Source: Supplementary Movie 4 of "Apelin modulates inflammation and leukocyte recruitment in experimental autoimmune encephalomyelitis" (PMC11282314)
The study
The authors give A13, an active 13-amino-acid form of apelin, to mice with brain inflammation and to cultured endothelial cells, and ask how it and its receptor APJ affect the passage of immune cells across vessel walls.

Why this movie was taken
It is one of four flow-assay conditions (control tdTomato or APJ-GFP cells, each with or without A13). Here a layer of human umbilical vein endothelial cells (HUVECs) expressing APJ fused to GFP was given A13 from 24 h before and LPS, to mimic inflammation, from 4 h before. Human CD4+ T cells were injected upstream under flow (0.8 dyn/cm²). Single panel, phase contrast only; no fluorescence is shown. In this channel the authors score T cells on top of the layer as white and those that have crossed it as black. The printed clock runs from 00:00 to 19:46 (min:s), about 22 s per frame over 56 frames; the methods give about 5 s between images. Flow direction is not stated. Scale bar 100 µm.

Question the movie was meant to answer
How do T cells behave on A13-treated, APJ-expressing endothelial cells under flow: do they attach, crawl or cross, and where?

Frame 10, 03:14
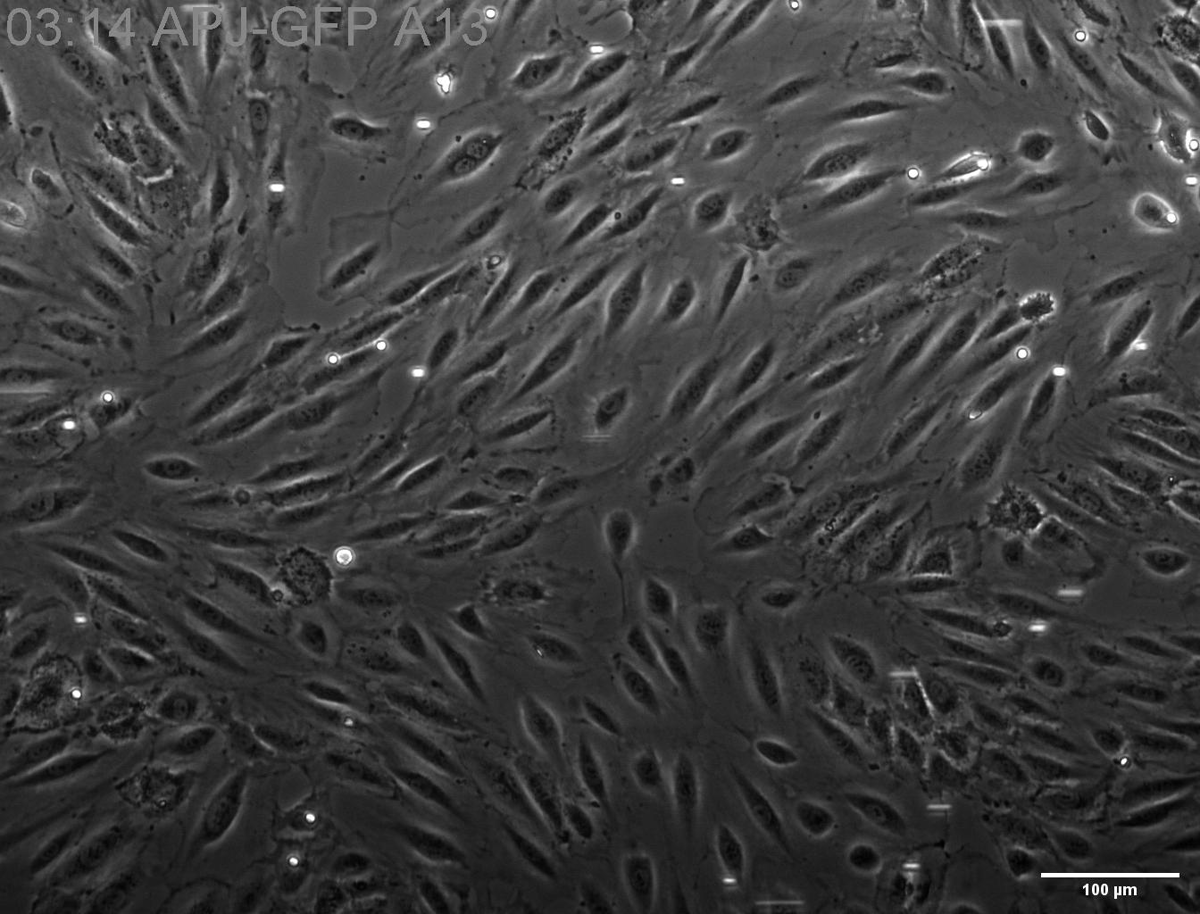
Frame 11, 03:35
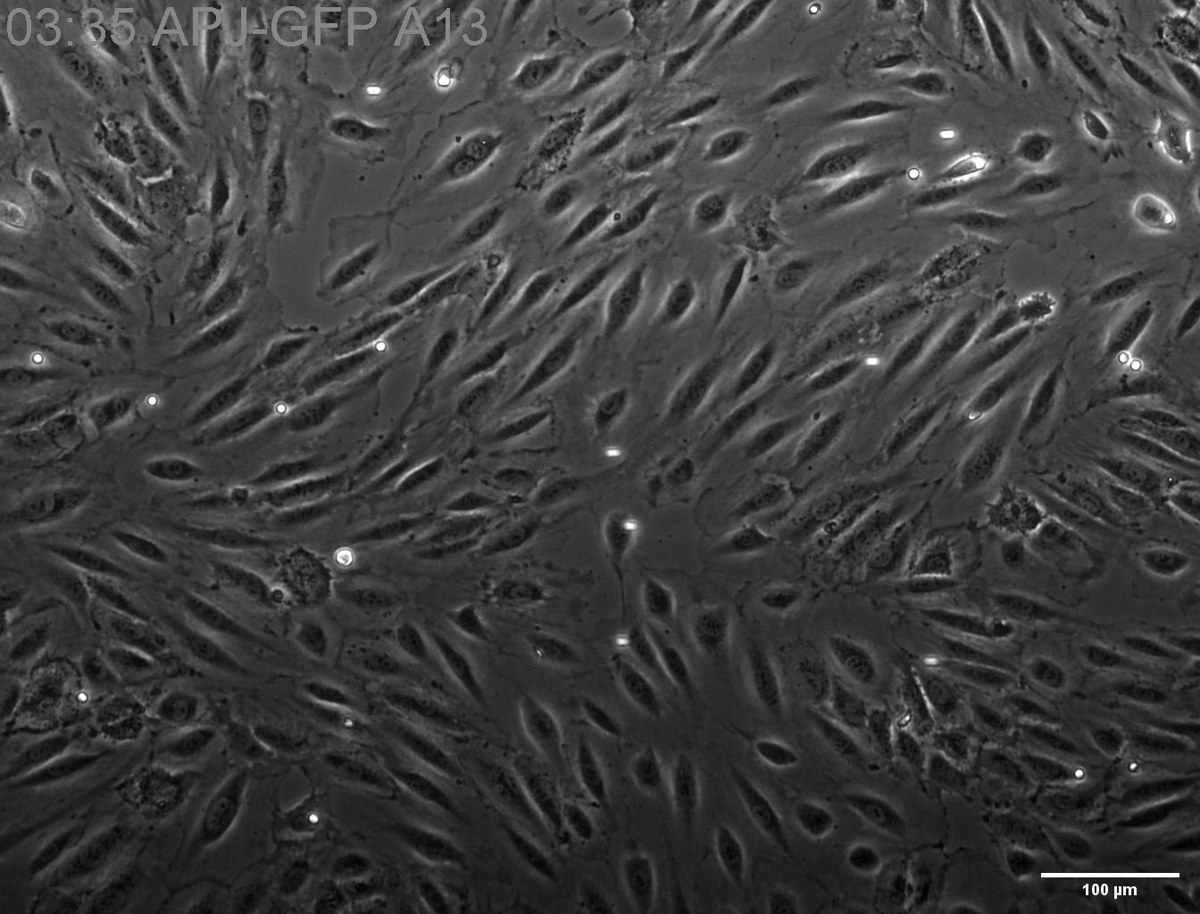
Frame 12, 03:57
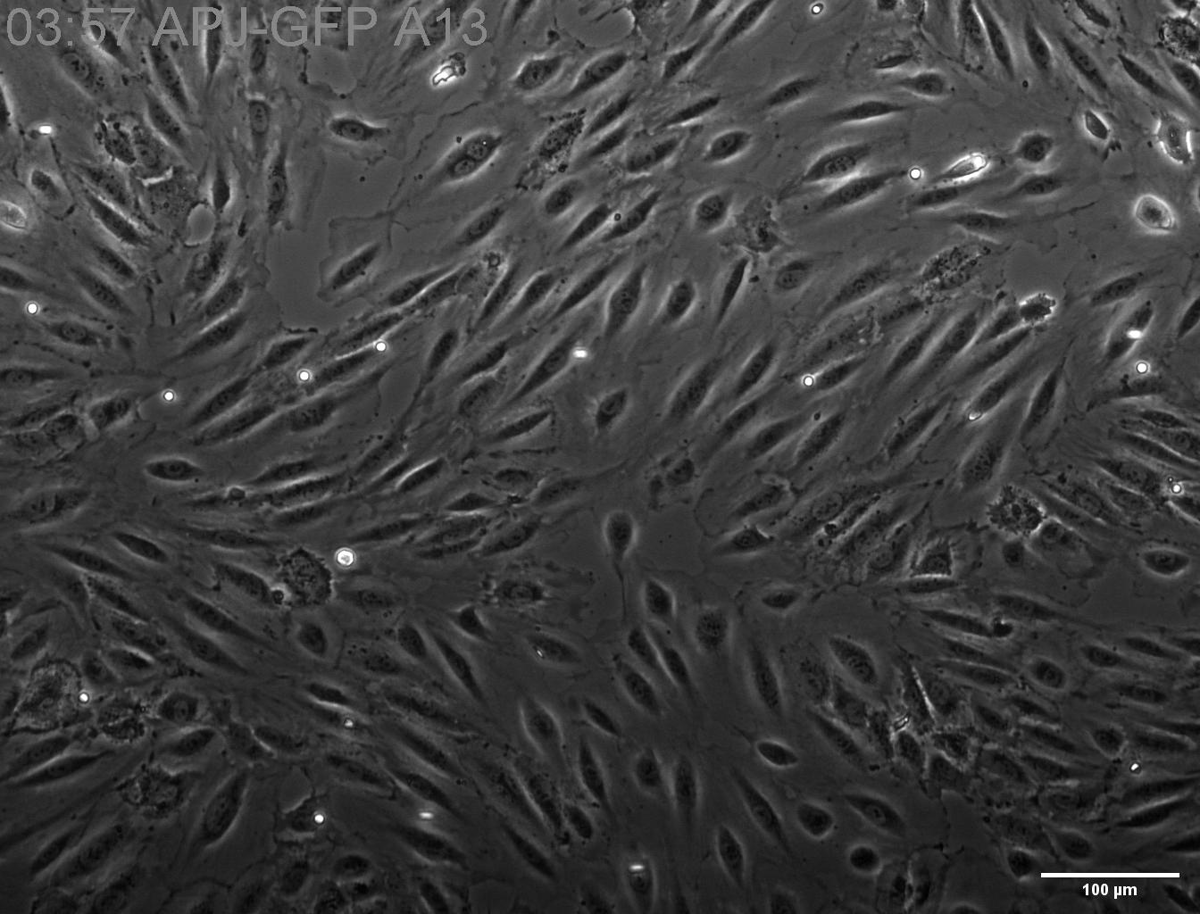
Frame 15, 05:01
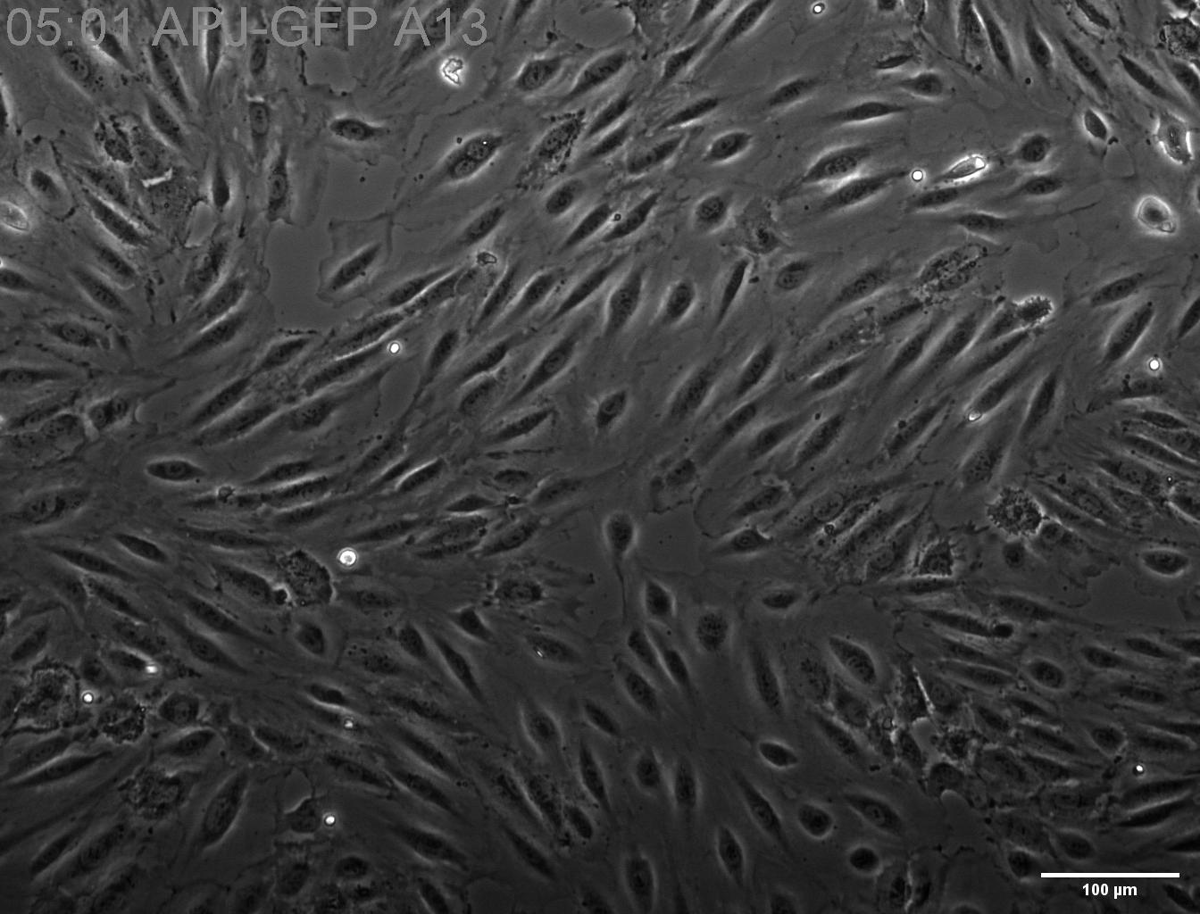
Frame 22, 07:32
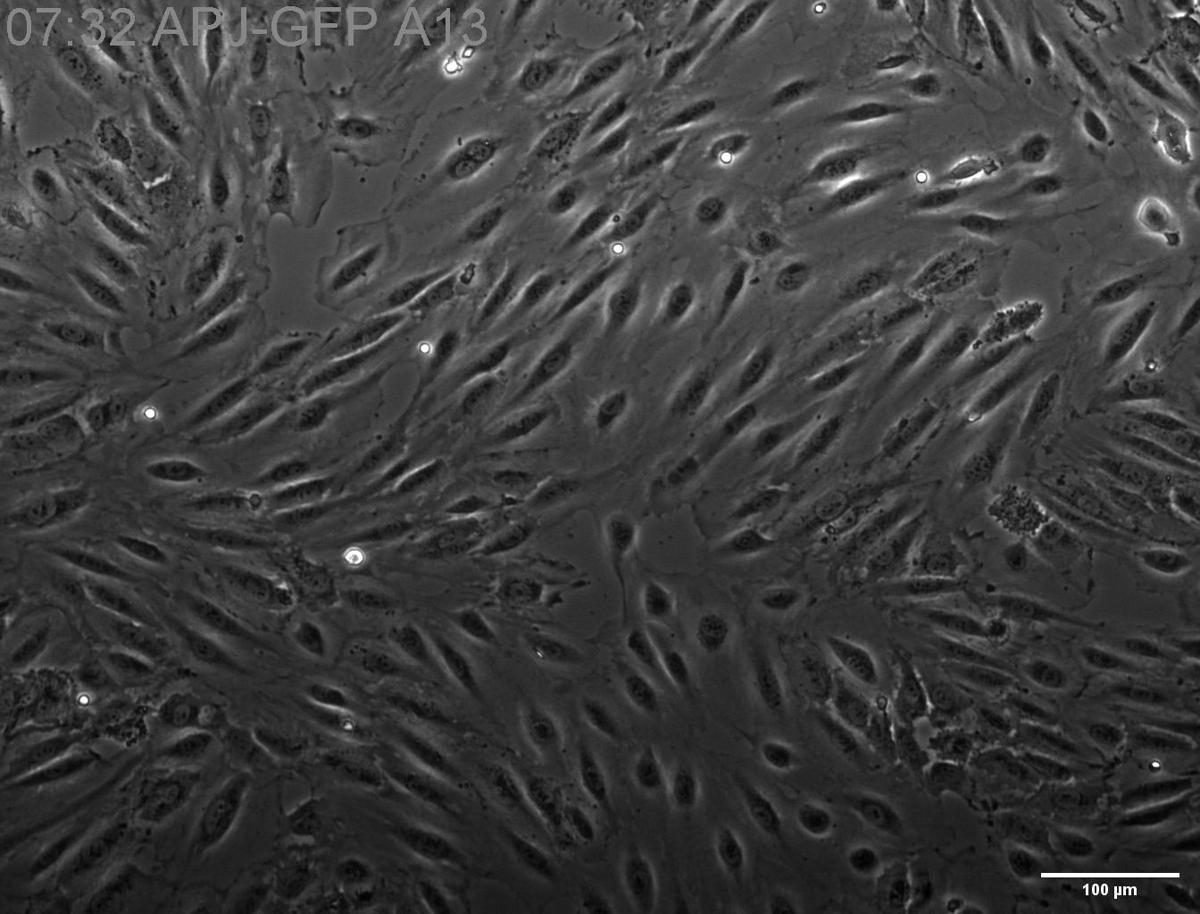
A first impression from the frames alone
T cells called 'held' creep steadily downstream for about 16 minutes while staying round. The notes treat the small cell as held within 1-3 µm per interval. Across the close-ups its small steps all point downstream and add up to roughly 20 µm between 03:14 and 19:46, about 1 µm/min, with almost no sideways movement. Neighbouring HUVEC nuclei show no matching shift, so field drift does not explain it. The large round cell covers about 40 µm, roughly twice as fast, as expected if the larger cell feels more drag on a similar set of bonds. Rolling is far faster and crawling cells change shape, so this is neither. Inference: it could be very slow bond turnover under load (integrin or tether slip), or a T cell carried on flowing endothelial membrane or cortex. Such cells would be scored as arrested, yet they never polarise here.

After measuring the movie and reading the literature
Some round stuck T cells drift with flow
Some round T cells that look stuck to cultured vessel-lining cells drift about a micrometre or two per minute, probably with the flow, but 19 of 43 tracked round objects did not drift that way, the cell layer itself moves by part of the same amount, and speed was not related to size.

What cannot be tested comes first: no flow stop, integrin block or stuck bead exists in these files, so the cause of the motion is open.

A T cell caught on a vessel wall is usually called rolling, arrested or crawling. The first reader saw two round cells that looked arrested yet slid slowly one way. Both do (2 of 2): the small cell by 19 µm in about 16.5 min, the large one by 46 µm including a settling step and a jump. Both stay round and show almost no net sideways motion. Left-to-right flow is inferred from short-range bright-cell displacements; longer-range ones are mixed.

The reader's control does not hold. The field has no x drift, but nuclei closest to the small cell moved 7-11 px in the same direction as its 26 px. Endothelial spots near it moved up to 12.7 px while it moved 15.7, and the process just behind moved 1 px. The small cell's creep beyond the endothelium is thus bounded only at about 0.2-1.0 µm/min. Spots near the large cell range from -6 to +14 of its 34 px, with one poor match at +24, so most of its motion is probably its own, not all.

Across the four movies, 24 of 43 round tracks creep faster than 0.3 µm/min in this direction, 13 hold and 6 go the other way. The pooled bias is +0.35 µm/min, with none sideways, but there is one movie per condition, two movies show it weakly, and not every object is a verified T cell. Size did not predict speed (rho=0.17, p=0.26), and one of the smallest objects outran the large cell. Of two bright bodies attached before injection, one drifted clearly and one wandered.

Slow slip of weakly bound cells plus movement of the layer is my preferred reading (about 50%); carriage by the endothelium alone (25%) and unresolved active crawling (15%) remain.

Fig. 5g plots crawling distance from spot tracks with no shape filter described. Such cells may therefore be counted as crawling, not arrested; the authors' tracks were not seen. Supplementary figure pages were read as text passages only.

The nearest paper, PMC6527389, shows human CD4+ T cells moving downstream on VCAM-1 or with LFA-1 blocked. What is left as new is slow creep of round cells against a local endothelial reference; eight searches of open papers found no such measurement. This is a real but modest effect, mainly a caution for measurement.

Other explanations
1. Mainly carried by HUVEC surface or HUVEC migration: about 25% (higher for the small cell). For: nearest nuclei +7 to +11 of 26 px; spots up to +12.7 of 15.7 px. Against: process just behind moved +1 px; population bias survives median background subtraction, although that background does not measure the exact patch under each cell.
2. Active downstream crawling without visible polarity (VLA-4/VCAM-1 type): about 15%. For: CD4+ T cells move downstream on VCAM-1 or with LFA-1 blocked. Against: no lamellipod or uropod seen, but a 10x image cannot exclude one.
3. Something else, such as pushing by neighbours: about 10%. No contact was seen before the large cell's f42-45 jump.
Stage drift is rejected for x.
Separately, the large cell (11.4 µm, granular) may not be a CD4+ T cell, about 50%.

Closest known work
PMC6527389 (opened), nearest: human CD4+ T cells on TNF-stimulated HUVEC under flow move upstream first, then randomly; downstream on VCAM-1 or with LFA-1 blocked. Same: cell type, HUVEC, movement with flow. Differs: migrating cells, not round slow creepers.
PMC10204262 (passages opened): CD4+ T cells crawl with flow on VCAM-1, against it on ICAM-1; 'stationary (not polarized)' is a category; no drift of those cells in the passages read.
PMC9254146 (passages opened): cytotoxic T cell/HUVEC protocol; counts a rounded unpolarised fraction and notes apparent movement of rounded cells from thermal drift in a static assay.
PMC10651737 (passages opened): review; VLA-4/VCAM-1 gives transient interactions and downstream migration.
PMC3656870 (not opened): monocyte membrane tethers; lead only.
Left as new: micrometre-per-minute downstream creep of round, unpolarised bound cells, measured against local endothelium.

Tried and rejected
Global x drift. Size dependence in the pooled set. Tracker jumps at f41-45 of the small cell. First registration attempt failed on a software argument and was redone by template matching. Some hand-entered starts in a check missed their cells (main 425,430 and 150,500; first coordinates of pre-attached bodies) and are not used; bodies re-tracked in a check. Withdrawn after re-checking: that both pre-attached bodies support drift (1 of 2 does clearly); that little of the large cell's motion is shared with endothelium (bounded only); a narrower relative speed for the small cell. Track selection (at least 12 detections over 14 frames, limited step size) misses fast or briefly bound cells.

